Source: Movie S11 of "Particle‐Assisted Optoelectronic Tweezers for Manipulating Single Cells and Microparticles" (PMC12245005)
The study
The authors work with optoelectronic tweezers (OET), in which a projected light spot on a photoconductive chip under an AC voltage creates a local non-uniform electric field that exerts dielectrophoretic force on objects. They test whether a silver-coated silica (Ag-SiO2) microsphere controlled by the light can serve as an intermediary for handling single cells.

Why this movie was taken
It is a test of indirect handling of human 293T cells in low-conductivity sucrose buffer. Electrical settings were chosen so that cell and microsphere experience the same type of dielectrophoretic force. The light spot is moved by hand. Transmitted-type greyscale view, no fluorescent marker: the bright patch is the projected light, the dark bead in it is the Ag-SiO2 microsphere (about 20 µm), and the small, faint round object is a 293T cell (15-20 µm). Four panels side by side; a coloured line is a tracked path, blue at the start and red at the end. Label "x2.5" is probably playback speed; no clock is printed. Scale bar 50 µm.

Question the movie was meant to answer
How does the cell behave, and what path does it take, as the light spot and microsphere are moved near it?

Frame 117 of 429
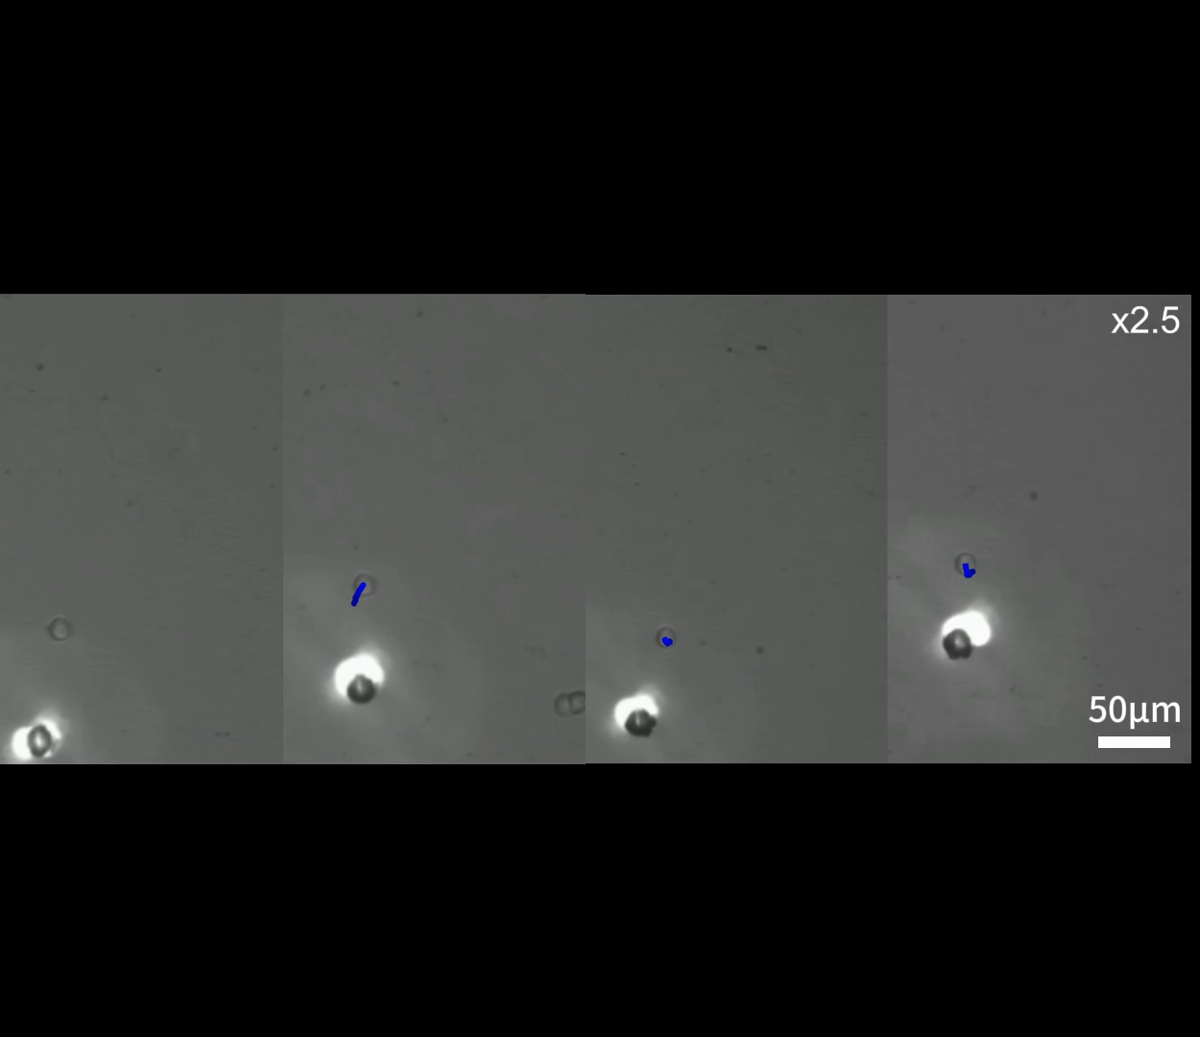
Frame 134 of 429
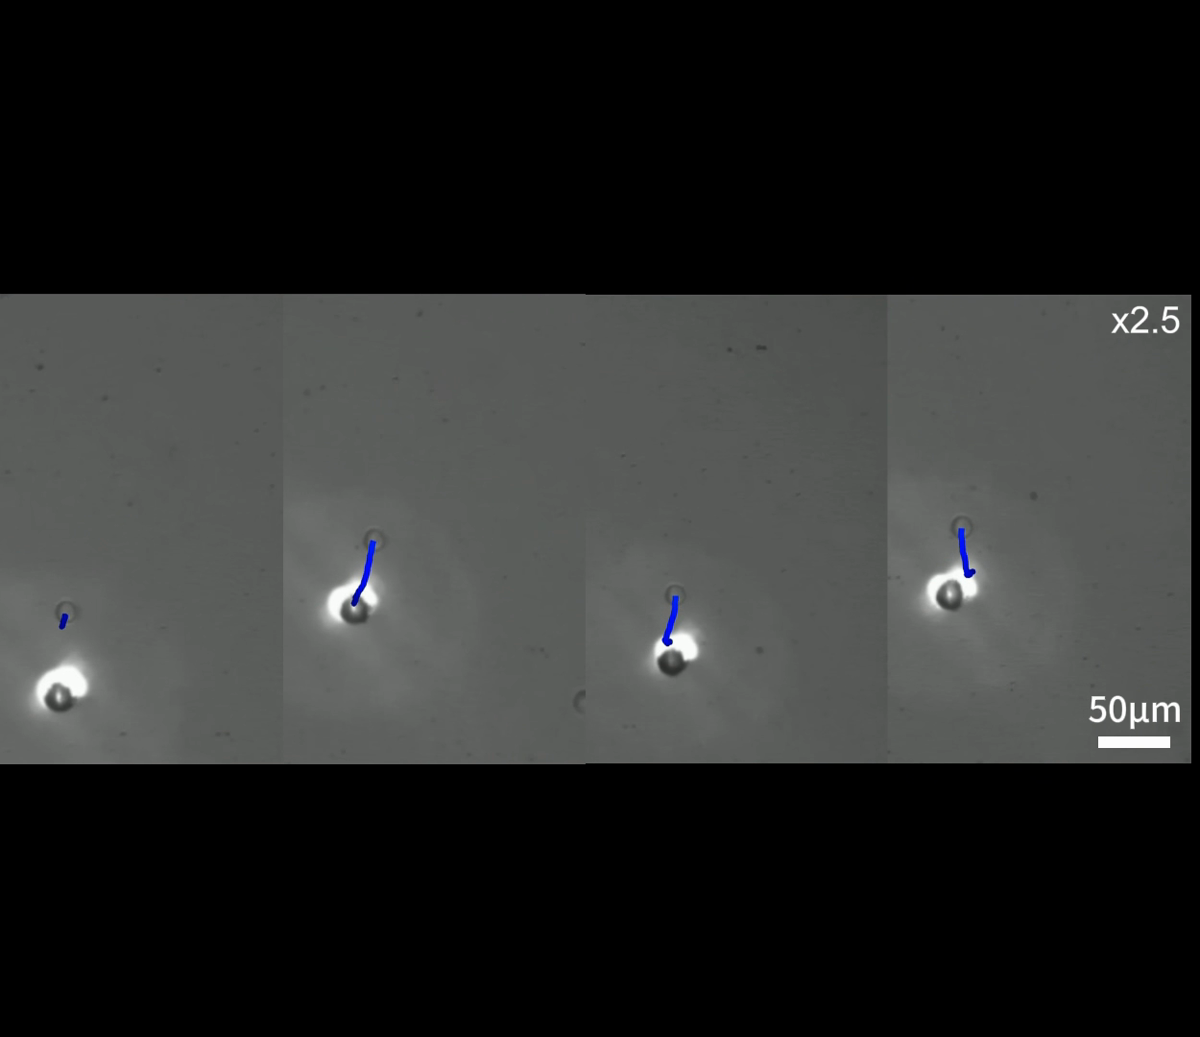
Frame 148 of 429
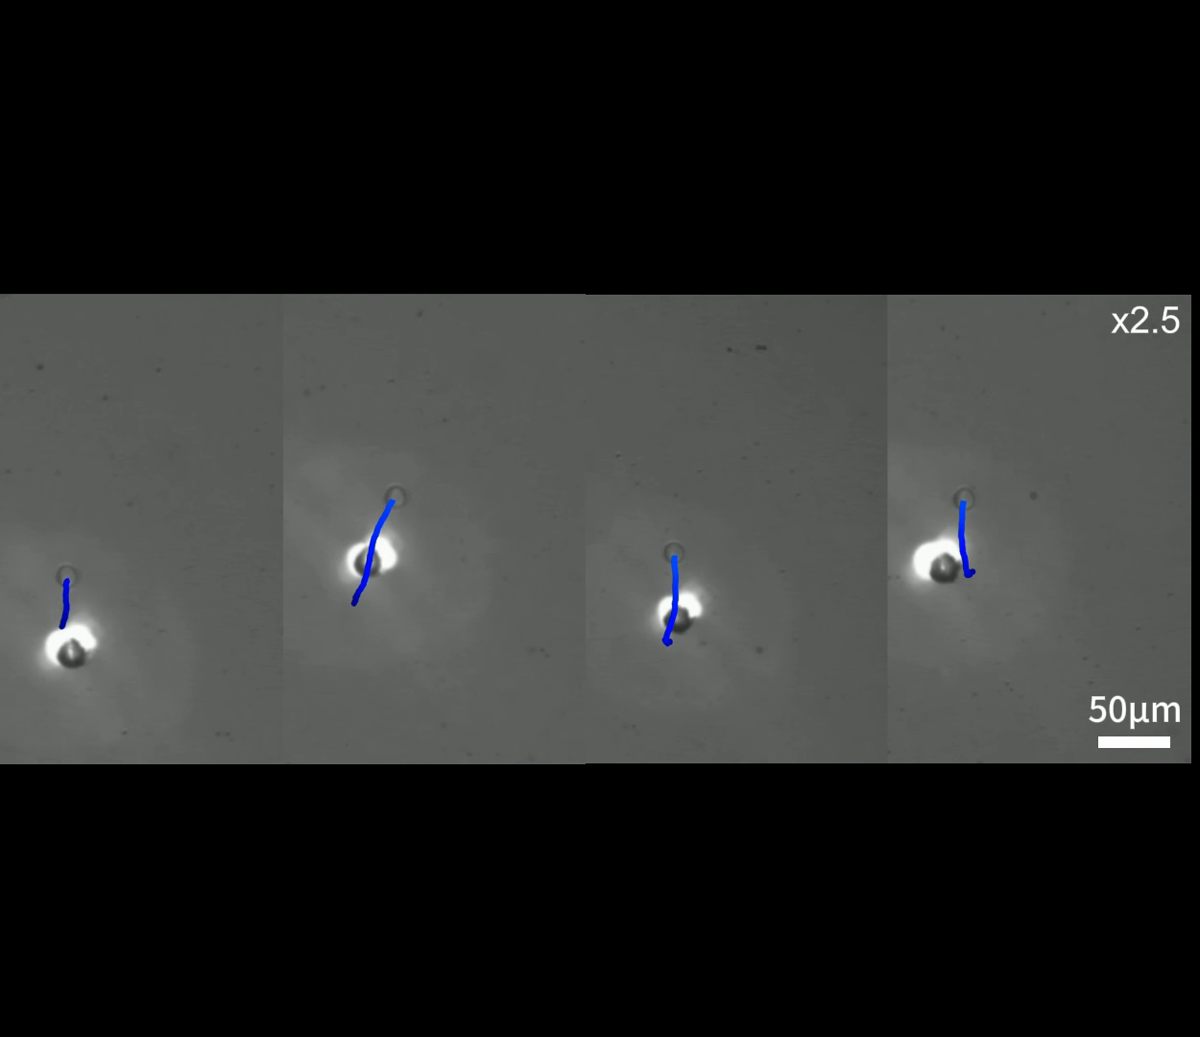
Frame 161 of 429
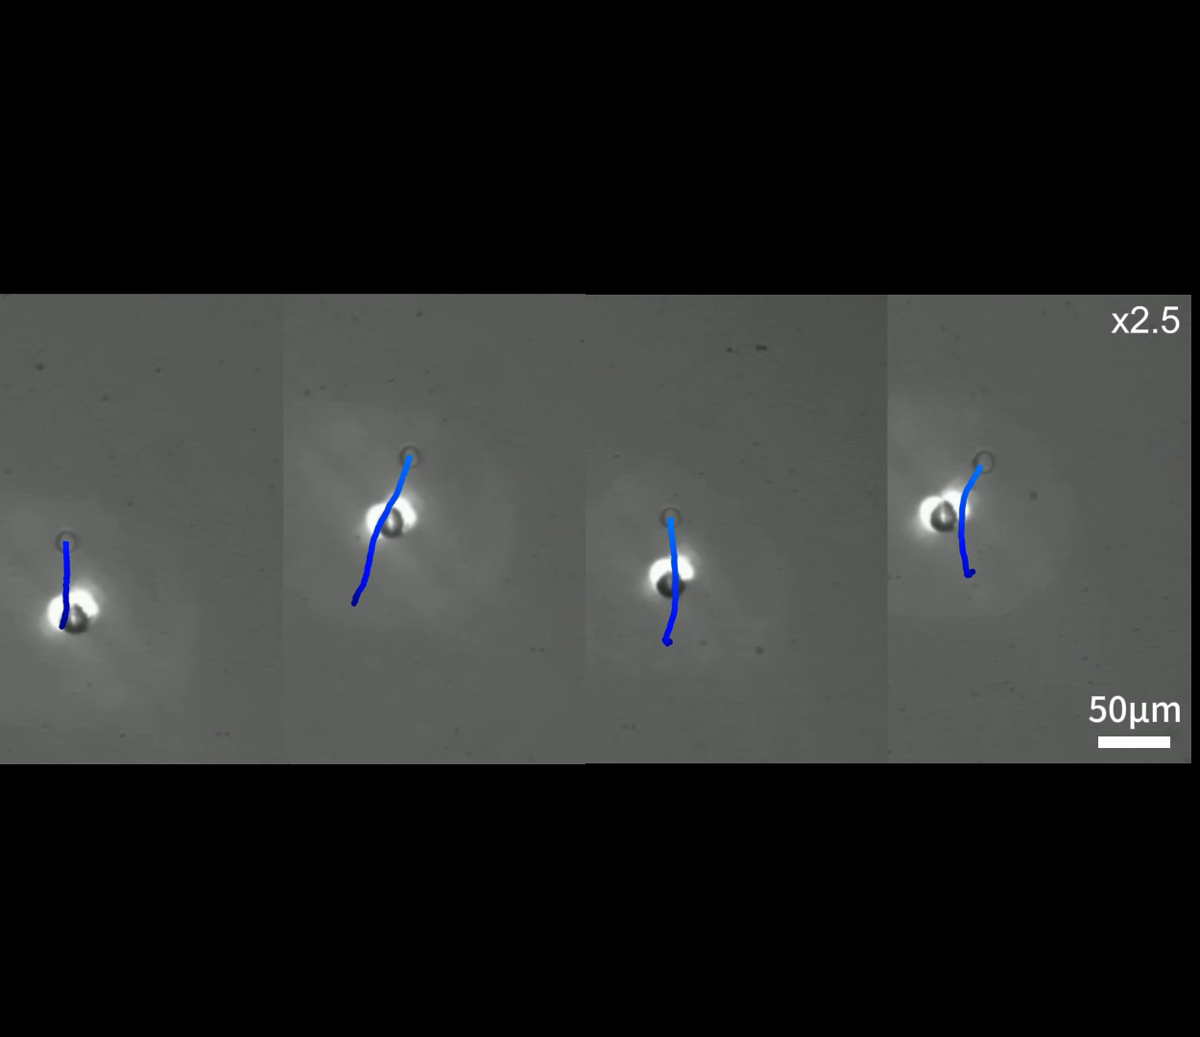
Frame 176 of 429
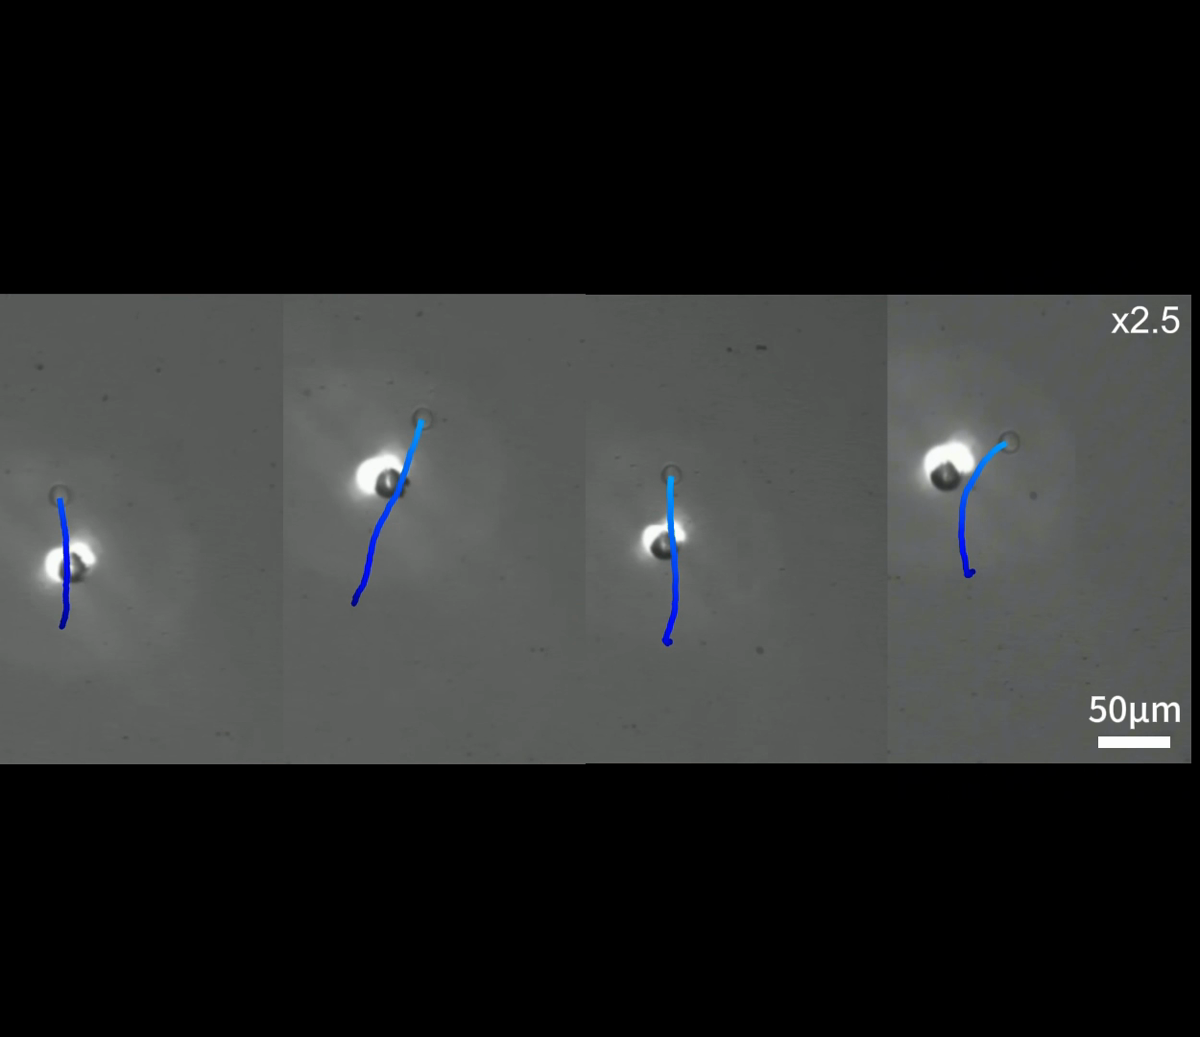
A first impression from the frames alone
A light-attracted bead drives cells away, reversing the pull expected from light alone. The frames show every cell retreating from the light-bead pair without contact, at working gaps of about 45-54 µm, even when the light lies on the cell-facing side. The beads follow the light. In the authors' companion movie at 10 V peak to peak and 250 kHz, bare light attracts such a cell, so the bead appears to reverse the net response. Established theory says that like-oriented dipoles side by side across a vertical field repel. Inference: bead-cell dipole repulsion outweighs the weak light gradient at this range. A flow generated around the bead is the main alternative.

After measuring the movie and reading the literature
A light-steered silver bead pushes cells without touching
In all six recordings examined at 250 kHz, a silver-coated bead steered by a light spot drove a human cell away without visible contact; the paper already reports this push and explains it as repulsion between two similarly polarised objects.

Optoelectronic tweezers pull or push a cell according to whether it is more or less polarisable than its medium at the chosen frequency. Here the light attracts a silver-coated bead, yet the 293T cell in front retreats. The reader inferred that bead-cell repulsion overrides the light's pull.

The tests that would isolate the cause are missing from the opened movies: bead without light, silica bead against a cell, neutral tracers, a frequency sweep at fixed geometry. The mechanism is therefore inferred.

The motion is real in 4 of 4 cells. Outward motion above 1 µm/s fills 1,026 of 1,082 valid frames, inward motion above 1 µm/s only 4, all at 70 µm or more. Part of this is the operator's choice to stay behind the cell. Speed also falls with distance, from about 24 µm/s at 35-45 µm between centres to 6 at 60-70 (frame rate assumed), steeply in three panels and weakly in the fourth. In the second panel the cell leaves at 20-23 µm/s during frames 354-366, with light facing it in 11 of 13.

It repeats in two further movies, one cell each: S12 and the 250 kHz part of S10 (86 of 86 frames). S10 is the nearest to a control. At equal light-cell distance the cell moved outward at 1.24 px/frame with the bead and at 0.32 without it, no more than background drift; closer in, bare light captured it. So the bead adds a push. Whether it overturns a measurable pull at one distance is untested, because the pull was seen only closer than the bead ever came.

Two results go against a simple reading. At 50 kHz, where the authors label the bead-cell force attractive, the same cell first retreated from the pair in 13 of 13 frames while light faced it; it stuck to the bead only afterwards. Light and bead forces are thus mixed, and the switch is clear only near contact. And a cell doublet over 110 µm from a resting pair drifted outward at about 10 µm/s, too far for a steep dipole force; it is a single short track and may be drift.

None of this is new. The source paper's stated principle is repulsion between bodies with like response. It shows beads resisting an attracting light because of a neighbour (Fig. 3C,D), force against separation (Fig. 4E), the balance of light attraction against bead repulsion (Fig. 5E) and this very movie (Fig. 6A-D). Simulation had already given the rule that like particles repel in a plane perpendicular to the field (PMC6190311). A sound reading of a reported result: low interest.

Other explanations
(1) Flow from the bead or light as main cause, about 10%. For: in panel 2 a doublet 113-121 µm from a resting pair moved outward at 10.3 µm/s (n = 1, 13 frames), faster than an inverse-fourth-power force would give (inference: below 1 µm/s); cells at 60-90 µm still move at about 6 µm/s; no tracer test. Against: near-contact capture at 50 kHz; background drift exists in S10 (83 px in 288 frames), though the doublet's own background is unmeasured; ICEO on metal spheres weakens above the double-layer frequency (PMC9866174 calls it predominant at low frequency). (2) Light alone repels at this range at 250 kHz, about 4%. For: spot geometry differs between movies. Against: one S10 cell shows drift only at 145-165 px and capture close up. The outward move off bare light at frames 421-445 is captioned 'Adjusting the AC frequency', before 250 kHz is shown. (3) Drag or contact by the moving bead, about 5%. Against: visible gaps of tens of µm. (4) Display or tracking artefact, under 1%: independent tracks agree with the drawn line within 5-8 px at the median, up to 15 px at the 90th percentile in panel 2; one substrate speck stayed within 1 px.

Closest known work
Nearest: PMC12245005 (source, opened): same finding, explanation and movie; nothing is left as new in the claim. PMC6190311 (opened by keyword): simulation, like particles in a plane perpendicular to an AC field always repel and unlike ones attract; no light, cells or experiment. PMC13305033 (opened by keyword): later review by the group citing this work as its ref. 67. PMC5013433 (opened by keyword): silver-coated beads strongly moved by OET light and distorting the field; no cell repulsion in the passages read. PMC9866174 (opened by keyword): ICEO and image-dipole repulsion of metal spheres from insulating walls; relevant to the flow rival.

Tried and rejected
First tracking run began at wrong coordinates and was discarded. The first bead-only detector missed 5-39% of frames, so pair centre was used. Tracers failed: one speck is stuck to the substrate and the second track was lost. My earlier statements that S10 holds no same-distance comparison, and that it shows a clean sign switch of the bead's effect with frequency, are both withdrawn after checks. A far S10 cell shifted from x = 230 to 213 px and back to 217 as the pair passed: too small to rely on. S10 distances are left in pixels because no scale bar was seen.

